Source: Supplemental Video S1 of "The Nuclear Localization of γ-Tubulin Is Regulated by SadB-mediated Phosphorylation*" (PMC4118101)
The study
The authors ask how SadB kinases and serine 385 of γ-tubulin affect where γ-tubulin is found in cultured mammalian cells, and what this means for the cell cycle.

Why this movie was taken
Human U2OS cells were synchronized with thymidine and transfected with the C-terminal part of γ-tubulin (residues 334-452) fused to GFP, with serine 385 changed to aspartate to mimic phosphorylation. The legend describes the cell as mitotic, with the fusion protein in the cytosol. This is the greyscale differential interference contrast (DIC) view, a single panel with no fluorescent marker; the GFP channel is a separate movie. A ×63 objective was used. The methods give one image every 2 min; there are 82 frames. No clock or scale bar is visible in the frames supplied.

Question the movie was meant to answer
How does a mitotic cell with this mutant fragment in its cytosol behave over time?

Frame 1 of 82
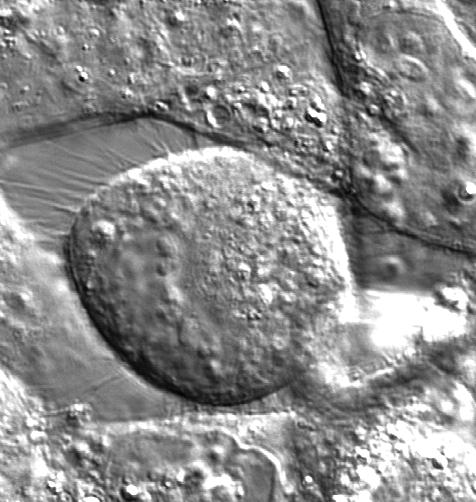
The central U2OS cell has rounded up for division, as the legend's "mitotic" implies: its body stands tall and domed among flat interphase neighbours, and thin retraction fibres still tie its margin to the ground it used to cover. In animal cells generally, rounding comes from loosened adhesions, a stiffer actomyosin cortex and osmotic pressure, and it makes room for the spindle. γ-Tubulin ring complexes, concentrated at centrosomes, nucleate many of the spindle microtubules. Once every kinetochore is attached, the checkpoint releases the APC/C, chromatids separate and an actomyosin ring divides the cell.

The experiment adds a GFP-tagged C-terminal piece of γ-tubulin with aspartate at serine 385, imitating phosphorylation, and asks how a cell carrying it in the cytosol progresses. DIC contrast comes from optical-path gradients, so neither the fragment nor microtubules can be identified here.

Granules, probably vesicles and mitochondria, crowd much of the cytoplasm. A smoother zone with lumpy borders, off centre, may hold condensed chromosomes or the spindle that excludes organelles. I see no clear nuclear envelope or nucleoli, and no furrow, so the cell is probably between prometaphase and metaphase, though one frame cannot settle this. The key question is whether chromosomes align and separate, or the cell stays rounded.

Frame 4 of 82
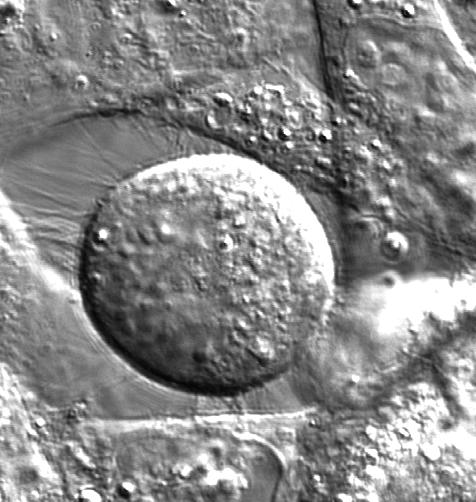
The cell is still finishing its rounding, so my earlier "has rounded up" was slightly premature. Over about 6 min at the stated interval, its angular outline becomes almost circular and its width shrinks by roughly a tenth. The corner facing the gap between neighbours pulls in first, mostly within the first 2 min, and the margin then withdraws more gradually. Retraction fibres still span the exposed ground, so the body is retracting while keeping some anchorage. Cortical actomyosin tension, acting with osmotic pressure as adhesions are released, probably drives this. In other cultured cells, rounding is largely complete by prometaphase to metaphase, which favours an early mitotic stage here.

The smoother zone has lost its lumpy borders and granules now lie across much of the cell, perhaps because chromosomes and organelles have moved, or because the taller body has shifted the focal plane. I see no distinct metaphase plate, chromatid separation or furrow. The cytosolic fragment, if present as the legend says, has not prevented rounding.

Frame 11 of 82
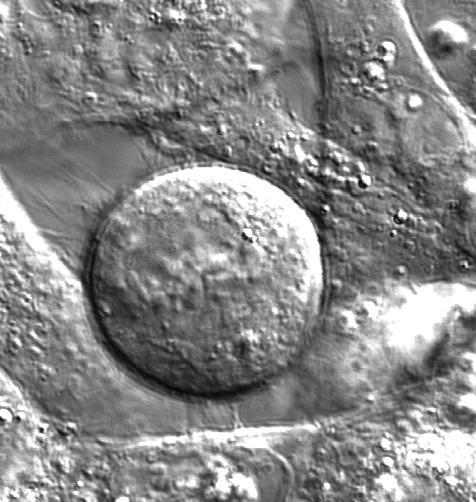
The cell is probably in prometaphase, with its spindle gathering chromosomes. About 6 min into this 14-min interval, short worm-like bodies appear in the smoother half of the cytoplasm, as expected of condensed chromosome arms. A few minutes later, coarse lumps form a loose band across the middle, which is less distinct by the end. In other mammalian cells, kinetochores capture microtubules and motors move chromosomes toward the spindle equator, so this may be congression. However, a focal shift could also change which bodies are sharp, and I see no stable plate, chromatid separation or furrow.

Rounding is nearly complete: the width falls by roughly another 8%, mostly in the first half, leaving an almost circular outline. Fewer retraction fibres are visible on the open ground. The granular neighbour meanwhile spreads into the gap beside the mitotic cell until it abuts it, while bare ground opens along its far edge, so it is shifting as well as spreading.

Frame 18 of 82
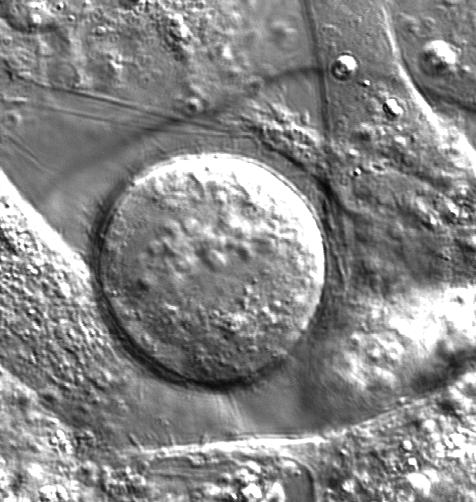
The spindle is probably holding the chromosomes around its equator. Coarse lumps sharpen into a band across the cell within the first few minutes, blur, and return in about the same place and tilt several minutes later. That recurrence strengthens the congression reading and suggests the earlier fading was largely a focal change. By the end the lumps look looser again, which could be focus or chromosomes still moving. A smoother, granule-poor zone lies beside the band, as expected where spindle microtubules exclude organelles.

The band never becomes a tight plate, so late prometaphase or an imperfectly aligned metaphase fits best. I see no separation or furrow. About 34 min into the recording, this wait is not by itself evidence of arrest: other human cells commonly need tens of minutes to satisfy the checkpoint.

The granular neighbour pulls its tip back by nearly half the mitotic cell's width, fastest at first, trailing long retraction fibres where adhesions probably persist.

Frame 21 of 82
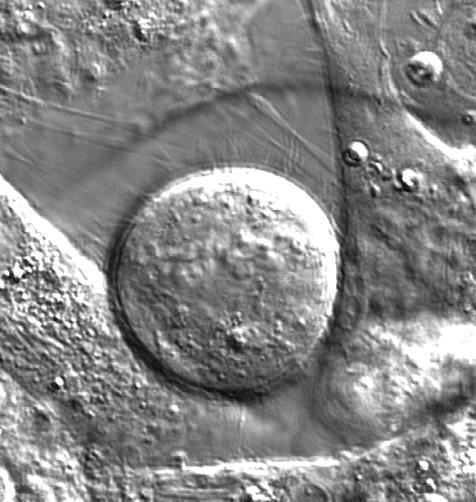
The mitotic cell still holds its chromosomes near the spindle equator without entering anaphase. Coarse lumps again form a band beside the smoother, granule-poor zone, clearest about 2 min in, then looser and more worm-like, but never two separating masses. This fits late prometaphase or unstable alignment, with the checkpoint perhaps still restraining the APC/C. Its diameter barely changes and no furrow forms, so cortical tension and internal pressure appear balanced. At about 40 min, a delay cannot yet be told from ordinary timing.

The neighbour is livelier. Over the 6 min it draws in the granular lobe lying against the mitotic cell, until only retraction fibres cross the bare ground. Actomyosin contraction probably pulls the lobe back faster than its adhesions release. Within the same neighbour, large vesicles, possibly macropinosomes, move from its narrow extension toward the body, about a third of the mitotic cell's diameter if the same ones are followed; microtubule motors or cytoplasm flowing with the retraction could carry them.

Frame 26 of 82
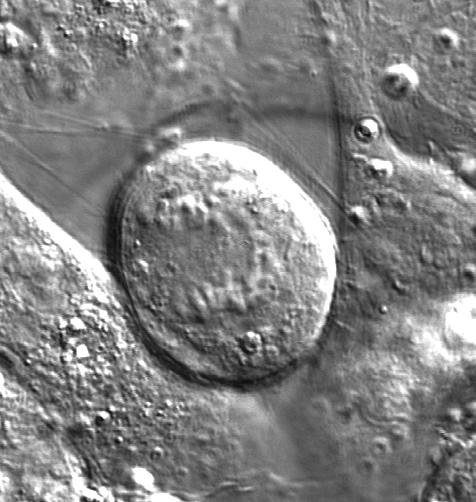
The U2OS cell has entered anaphase: its sister chromatids now form two coarse, finger-edged masses facing each other across a smooth zone, separated by roughly 40% of the cell's diameter. About 2 min into this interval the chromosomes form their narrowest, most continuous band yet. The band then loosens, and two clear sets appear only in the last step. The checkpoint has therefore probably been satisfied, letting APC/C-activated separase cut cohesin while shortening kinetochore fibres and midzone sliding pull and push the sets apart. The fingers are probably trailing chromosome arms.

The earlier loose bands thus did not mean arrest, and one chromosome set now lies across the former smooth zone, supporting its identity as spindle. The body has lengthened by nearly a tenth along the separation axis, and a small bleb-like bulge appears near one pole, but no furrow is visible. Neighbours also change abruptly in this last step, so a longer gap or refocus may exaggerate the speed. If expressed, the fragment has not blocked chromatid separation.

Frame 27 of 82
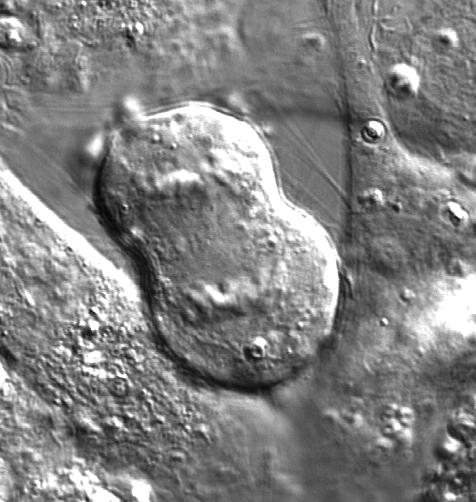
The cell has begun cytokinesis while its chromosomes are still separating. In one nominal 2-min step, a furrow indents both sides, narrowing the waist to roughly two-thirds of the former width. It lies midway between the chromosome sets and nearly perpendicular to their axis, as expected if the anaphase midzone activates RhoA at the equator and myosin II tightens an actin ring there.

The sets move about a third farther apart and their fingers gather into denser bars, probably as trailing arms catch up. The body lengthens by a similar distance, while neither set gets closer to the cortex at its own end; this points to spindle elongation (anaphase B), although the spindle poles themselves are not visible. Most of the lengthening is toward the open ground, where two blebs now protrude near the pole. In other dividing cells, such blebs release cortical pressure.

If present, the cytosolic fragment has not prevented furrow assembly or early ingression; abscission remains untested.

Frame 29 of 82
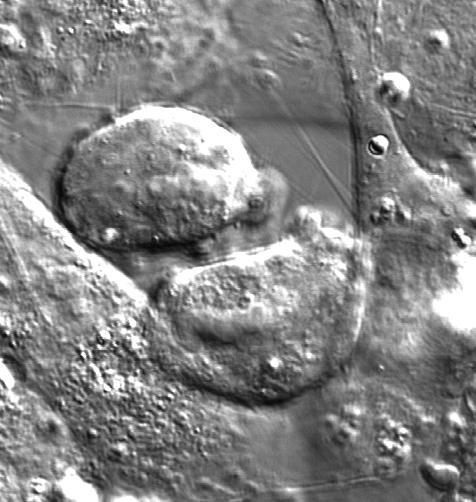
The furrow has nearly finished ingressing, dividing the U2OS cell into two daughters. Most of this happens in the first nominal 2-min step, when the waist collapses to a narrow contact, presumably as myosin II closes the actin ring around the midzone. The chromosome sets move only a few percent farther apart in either step, although the cell is cut between them, so most spindle elongation was over before the furrow closed. Each daughter inherits one compact bar; its texture later softens, which could be early decondensation or focus.

In the second step the daughters broaden by about a tenth across the division axis and a gap opens between most of their facing sides. The blebs at the pole facing open ground disappear, while rounded, raised protrusions swell from both daughters beside the former furrow. Their shape and speed suggest cortical blebs, as if pressure is now escaping next to the furrow rather than at the pole; early respreading is less likely.

No intercellular bridge or midbody is clearly resolved, so separated bodies do not prove abscission, which in other human cells commonly follows much later. The fragment has not blocked furrow closure.

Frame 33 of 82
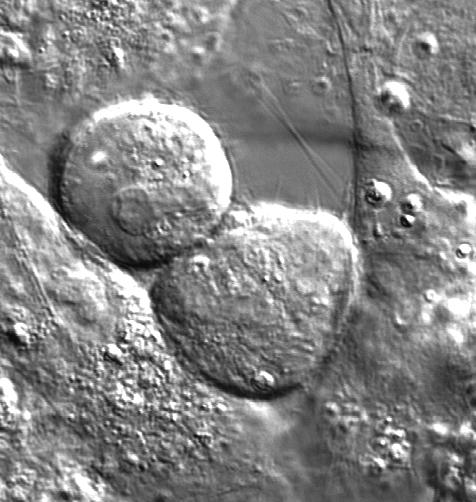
The two daughters are rounding up after cleavage, and the protrusions beside the former furrow behave as cortical blebs: they swell, crumple and are taken back within minutes. The daughter beside the open ground withdraws its thin skirt within about 4 min and goes from oval to nearly circular, its long axis shortening by roughly 10–15%. Its sister blebs for longer along its former furrow side, even pushing one protrusion over the right-hand neighbour's edge, then over the last 4 min absorbs these bulges into a smooth, filled-out margin bearing fine spikes. Blebbing and recovery like this probably reflect myosin tension and pressure evening out after furrow closure, with cortical actin rebuilt beneath the detached membrane.

The gap closes and the daughters press together, hiding any bridge, so abscission stays unresolved.

The chromosome bars fade over the first 4 min, consistent with telophase decondensation, though tilting or focus could contribute. A small round outline appears last in the more circular daughter; it could be a reforming nucleus or a vacuole.

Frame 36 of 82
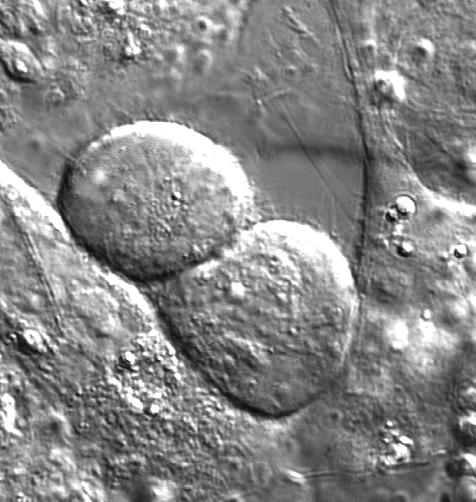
The two daughters stay rounded and paired while their cortices continue to settle, with no sign yet of respreading. The daughter farther from the open ground loses its squared-off corner step by step and becomes a smooth oval, and the fine spikes there become sparser; cortical tension is probably evening out. Its sister goes from nearly circular to oval, about a tenth longer, mostly over the last 4 min, as the contact between them lengthens by perhaps a third. The daughters are probably pressing or adhering together, though spindle-axis tilt or early relaxation could also contribute. The junction still hides any midbody, so abscission remains open.

The round outline I offered as a possible reforming nucleus is gone within 2 min, so it was more likely a vacuole or focus-dependent structure. No nuclear envelope or nucleolus is clear in either daughter, so nuclear reassembly cannot be judged.

The neighbour's large vesicles cluster and rearrange from step to step, consistent with active transport.

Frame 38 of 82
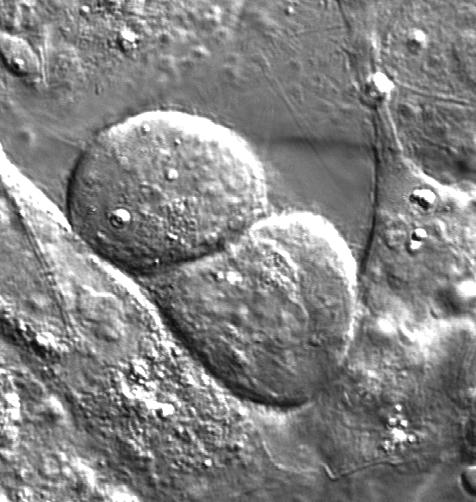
The daughters now seem to be sorting their contents, with organelles clustering and perhaps a nucleus re-forming, although both cells stay rounded. Small granules gather into a patch in each daughter; these may be endosomes, lysosomes or regrouping Golgi fragments. In the daughter wedged between the neighbours, a curved line, faint at first and clear by the end, separates this granular cytoplasm from a smoother, organelle-poor zone. It could be a new nuclear envelope around decondensing chromatin, but it does not form a closed outline and no nucleolus shows, so a membrane fold or the edge of a flattening region is also possible.

That daughter's lower margin fades where it meets a neighbour, perhaps from early flattening or overlap. The contact between daughters lengthens slightly and still hides any bridge.

The right-hand neighbour's narrow extension thins by nearly half as its edge retreats from the bare ground, probably by contraction. Two of its vesicles converge until almost touching, consistent with motor-driven transport.

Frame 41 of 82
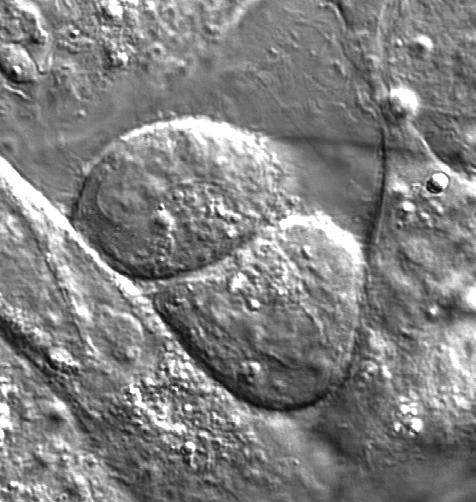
Both daughters are moving toward interphase organization, with organelles gathering on the side facing the sister and a nucleus probably re-forming deeper in each cell. In the daughter beside open ground, a large vesicle travels about a fifth of the cell's width toward the granular patch, fastest in the first 2 min. This fits dynein-driven transport toward a microtubule-organizing centre, though the centrosome is not visible. A smooth zone with a curved border appears beside the patch over the last 4 min.

In the other daughter, the curved line persists and a lower border joins it by the end, partly enclosing a smooth area beneath the granules. Any nucleus therefore probably lies inside this curve, not in the outer smooth zone I described. Neither outline closes and no nucleolus shows.

That daughter's lower margin becomes distinct again, weakening my flattening reading. Its sister lengthens slightly and its steep edge near the former furrow becomes ragged and lower, perhaps the first respreading. The contact still hides any bridge.

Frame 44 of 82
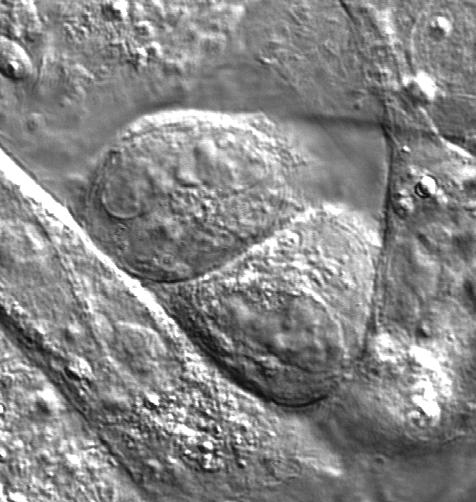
Both daughters are now flattening toward interphase shape, and the nuclear reassembly suspected earlier looks firmer. The daughter wedged between the neighbours broadens by about a tenth toward the right-hand neighbour, mostly in the last 2 min, as its steep rounded shoulder gives way to a thinner, angular margin against that neighbour's edge. Its sister's margin facing the bare ground also becomes low and frayed. This supports my earlier tentative respreading reading: cortical tension is probably falling while new adhesions and actin-driven protrusions form.

In the wedged daughter, the curved line sharpens into most of an oval around a granule-poor, lumpy interior, with organelles crowded outside it. That fits a re-formed nuclear envelope around decondensing chromatin, though no lump is clearly a nucleolus. Its sister shows a small rounded outline near the outer end, sharpest last. This could be a nuclear lobe, a micronucleus or a vacuole, so a missegregated chromosome cannot be inferred. The contact still hides any bridge.

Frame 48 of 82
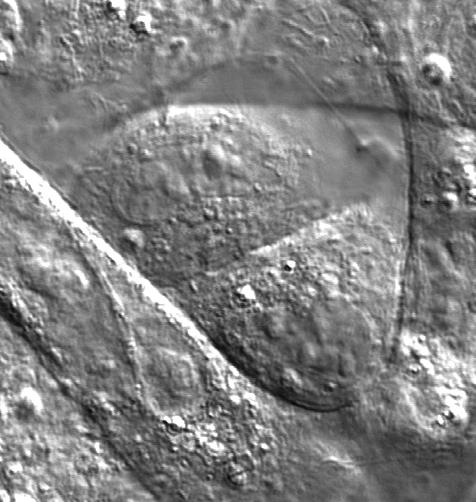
Both daughters keep flattening, the one beside open ground most. Its steep rounded edge in the corner between sister and diagonal neighbour shrinks over the middle frames and is gone in the last, as the cell fills that corner, probably because cortical tension falls while adhesions form. The small round outline at its outer end widens into the end of a larger, smoother area containing a nucleolus-like body. That favours part of a re-forming nucleus over a vacuole or micronucleus, although the border is incomplete.

The wedged daughter shifts toward the right-hand neighbour as that cell's edge recedes, so it may be starting to migrate or simply taking up released space. Refractile vesicles appear among its organelles within 2 min and then separate, perhaps endocytic compartments. Its nuclear outline fades, probably with focus.

The diagonal neighbour is migrating past the daughters along its own long axis. An oval body near the end of its nucleus, probably a nucleolus or nuclear lobe, advances by most of that oval's width behind a cluster of granules, while the cell's leading tip also moves forward, by rather less. Nuclear travel is therefore partly the cell's own migration, with some extra forward movement inside it; DIC does not show which motor or cortical pull drives this. No midbody is visible.

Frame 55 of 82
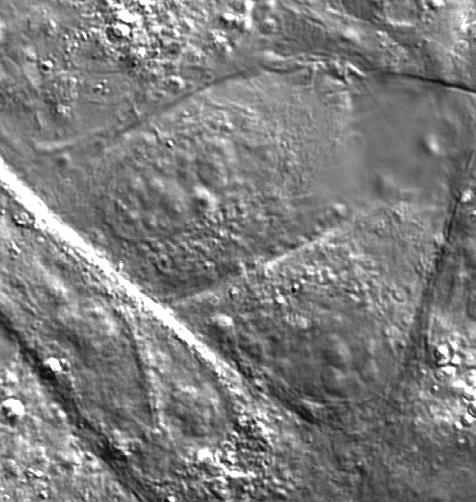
Both daughters now look like early G1 cells: each has a nearly complete oval nucleus inside a low, spread body. Over the middle of the interval, the wedged daughter's curved border closes around most of a granule-poor area with two or three rounded bodies, probably nucleoli. Its sister's outline also becomes a near-complete oval, clearest at the penultimate step. Although focus affects sharpness, this makes nuclear-envelope reassembly around decondensed chromatin the best reading in both cells.

Respreading continues. The wedged daughter's steep, rounded margin flattens over the first several minutes, and its sister loses its raised shoulder, then shows a thin granular sheet across the open ground, as expected of actin-driven protrusion. The neighbour edge crossing that ground withdraws abruptly midway, and contorted strands appear where it meets the daughter, perhaps buckled retraction fibres or ruffles. The imaged plane drops toward the substrate at about the same time, bringing the cell's broad base into view, so the suddenness of the flattening is exaggerated. The right-hand neighbour retreats too, freeing more space.

The daughters' straight contact persists without a resolved midbody, so abscission remains open. The fragment has not prevented formation of a main nucleus in each daughter.

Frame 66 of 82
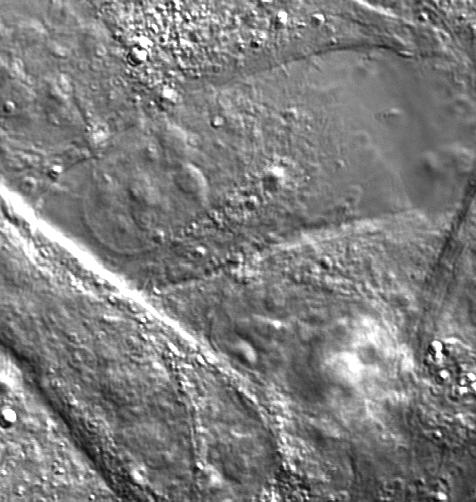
The daughters are consolidating as interphase cells: nuclei are maturing and leading sheets are claiming free ground. In the daughter beside open ground, the nuclear border is almost continuous about 8 min in; later its inner end stays crisp and the nucleolus-like bodies stand out more, as expected if rRNA transcription has resumed. One, a sharp oval near the opposite side, could instead be a nuclear lobe. Organelles remain gathered along the nuclear side facing the sister.

Both daughters advance a thin margin into the shrinking gap, and their shared boundary lengthens by roughly 40%, probably through Arp2/3-driven actin protrusion. The wedged daughter loses its remaining steep lower edge within about 12 min. A thick-looking patch flickers, then settles over its nuclear region and obscures the nucleoli; overlap by the neighbour or focus could explain it, so renewed rounding cannot be inferred.

The diagonal neighbour's nucleus keeps sliding along that cell. No midbody is resolved, leaving abscission open.

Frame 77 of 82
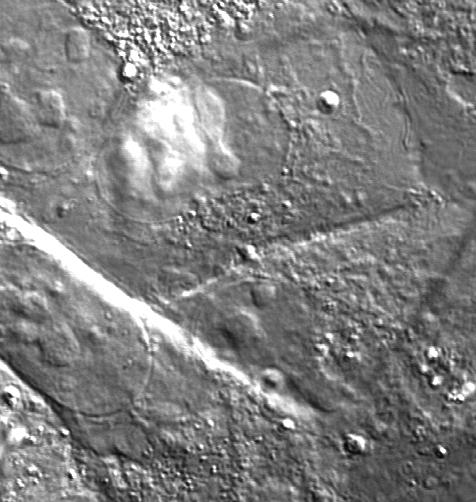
The daughters now have well-organized interphase nuclei and continue to spread. In the daughter that faced open ground, a large, almost closed nuclear border becomes clear about 14 min in. The sharp oval I offered as a possible nuclear lobe lies well inside it and becomes part of a dumbbell-shaped body, so it is more likely a nucleolus, perhaps two touching or fusing. In the wedged daughter, a curved border and nucleolus-like bodies also become clearer. All of this sharpens in one step as the imaged plane drops toward the substrate, so it reveals nuclei already built rather than a sudden step in their assembly.

The thick-looking patch over the wedged daughter coarsens and brightens, then vanishes in the last step as a similar one covers the sister's nucleus. A loose cell or debris passing above would explain this better than rounding, since nuclear features remain beneath it.

The daughter's outer sheet throws up contorted folds about 8–10 min in, probably actin-rich ruffles, then advances until little bare ground remains. The same focal step brings in a large nucleus beside the daughters, where the diagonal neighbour had appeared to lie. It moves by about half its width over the last 8 min, but it belongs to a different cell: the paired fluorescence movie shows no fragment there, whereas the diagonal neighbour is brightly labelled and now lies farther along. A second cell therefore appears to be moving up behind or beneath the first. Abscission remains unresolved; the fragment has not prevented two daughters entering interphase.

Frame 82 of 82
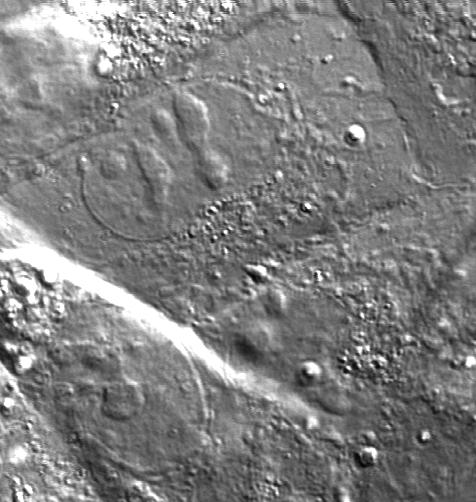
The daughters end the movie as interphase cells. In the one that faced open ground, the overlying patch leaves within the first 2 min, revealing a large, smooth nucleus with four nucleolus-like bodies. They keep nearly the same arrangement for the remaining 8 min, and the dumbbell keeps its waist, so touching nucleoli or slow fusion both remain possible. A similar patch then lies over the upper-left cell, which strengthens the reading of loose material passing above.

The contorted folds on that daughter's outer sheet flatten, leaving a broad, organelle-poor lamella against neighbouring cell edges; ruffling has probably given way to stable spreading. The wedged daughter changes little. The large nucleus of the unlabelled cell beside them advances another third to half of its width, in the direction the labelled diagonal neighbour took before it. Its cell's margins are not clear enough to separate migration of the whole cell from nuclear movement within it.

Over about 160 min, this cell aligned and separated its chromosomes, divided and rebuilt two main nuclei. The paired fluorescence movie shows dim, diffuse fragment in the cell and both daughters, so at this level it did not block these steps; altered timing cannot be judged from one cell, and abscission remains unproven.

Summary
A dividing cell rounds up by actomyosin tension and osmotic pressure, uses a microtubule spindle to align and separate its chromosomes, and then splits with a contractile ring. Times assume 2 min per frame. This U2OS cell finished most of its rounding by about 20 min, while coarse chromosome-like lumps gathered into a loose, recurring band. The narrowest band came near 42 min. By 50 min two chromosome sets faced each other, so the checkpoint had probably been satisfied. The furrow appeared at 52 min, by which time the sets had nearly reached their full separation, and had nearly closed by 54–56 min. The daughters blebbed, then rounded and pressed together by 64–70 min. From about 80 min they flattened, probably as cortical tension fell and adhesions formed. Oval nuclei with nucleolus-like bodies were outlined by about 108 min. By 162 min both daughters were spread interphase cells, organelles lay beside their nuclei, and the open ground was largely covered. Drops of the imaged plane toward the substrate near 102–106 and 144 min make spreading and nuclear outlines look more sudden than they were.

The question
The movie answers this well for one cell. It is the S385D cell: the paired fluorescence movie has the same cells and shows dim, diffuse fragment in the dividing cell and both daughters, excluded only where the chromosomes and later the nucleoli lie. A mitotic cell carrying the fragment in its cytosol can round up, gather chromosomes, enter anaphase, cleave and build a main nucleus in each daughter. Frames 11–25 show the loose band, 26 anaphase, 27–29 furrowing, 44–55 nuclear reassembly and 82 interphase daughters. The cell with the unmutated fragment goes from separating chromosomes to a nearly closed furrow in a similar few minutes if imaged at the same interval. By its end the unmutated fragment is brighter in the nuclei than in the surrounding cytosol, apart from bright filaments, whereas the mutant fragment shows no such enrichment; this fits phosphorylation-like charge keeping it from accumulating in the nucleus. Both recordings start after mitotic entry and each shows one cell, so a delay of mitosis or of G1 cannot be judged, and abscission remains unproven.

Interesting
1. The chromosome band stayed loose for roughly 30 min before anaphase, whereas the cell with the unmutated fragment, already in metaphase when recording began, held a tighter plate for about 16 min. This could mean slow congression or weakened microtubule nucleation, but this recording starts earlier in mitosis, and focus and spindle tilt blur the evidence. Confidence is low. Test: image H2B and tubulin in fragment-expressing, wild-type-fragment and GFP-only cells, timing congression and scoring lagging chromosomes.

2. The daughters blebbed after furrow closure, then became smooth and rounded before spreading. The cell with the unmutated fragment also blebs, though less, so blebbing itself is not special to the mutant. Cortical pressure may need to even out before adhesion resumes. I am confident of the shape sequence, but not of the cause. Test: image actin, myosin II and ezrin, with local or timed ROCK inhibition.

3. The brightly labelled diagonal neighbour migrated along its long axis into the space beside the dividing cell, its tip advancing by more than a mitotic cell's diameter by about 106 min. A nucleolus-like body near the end of its nucleus kept moving forward after the tip stopped, so the nucleus may be repositioned within the cell. Later a second, unlabelled cell's nucleus moved the same way. Confidence is high for the migration, moderate for separate nuclear movement and low for mechanism. Test: track nucleus, centrosome and cell edges together while inhibiting myosin or dynein or disrupting LINC complexes, which couple the nucleus to the cytoskeleton.

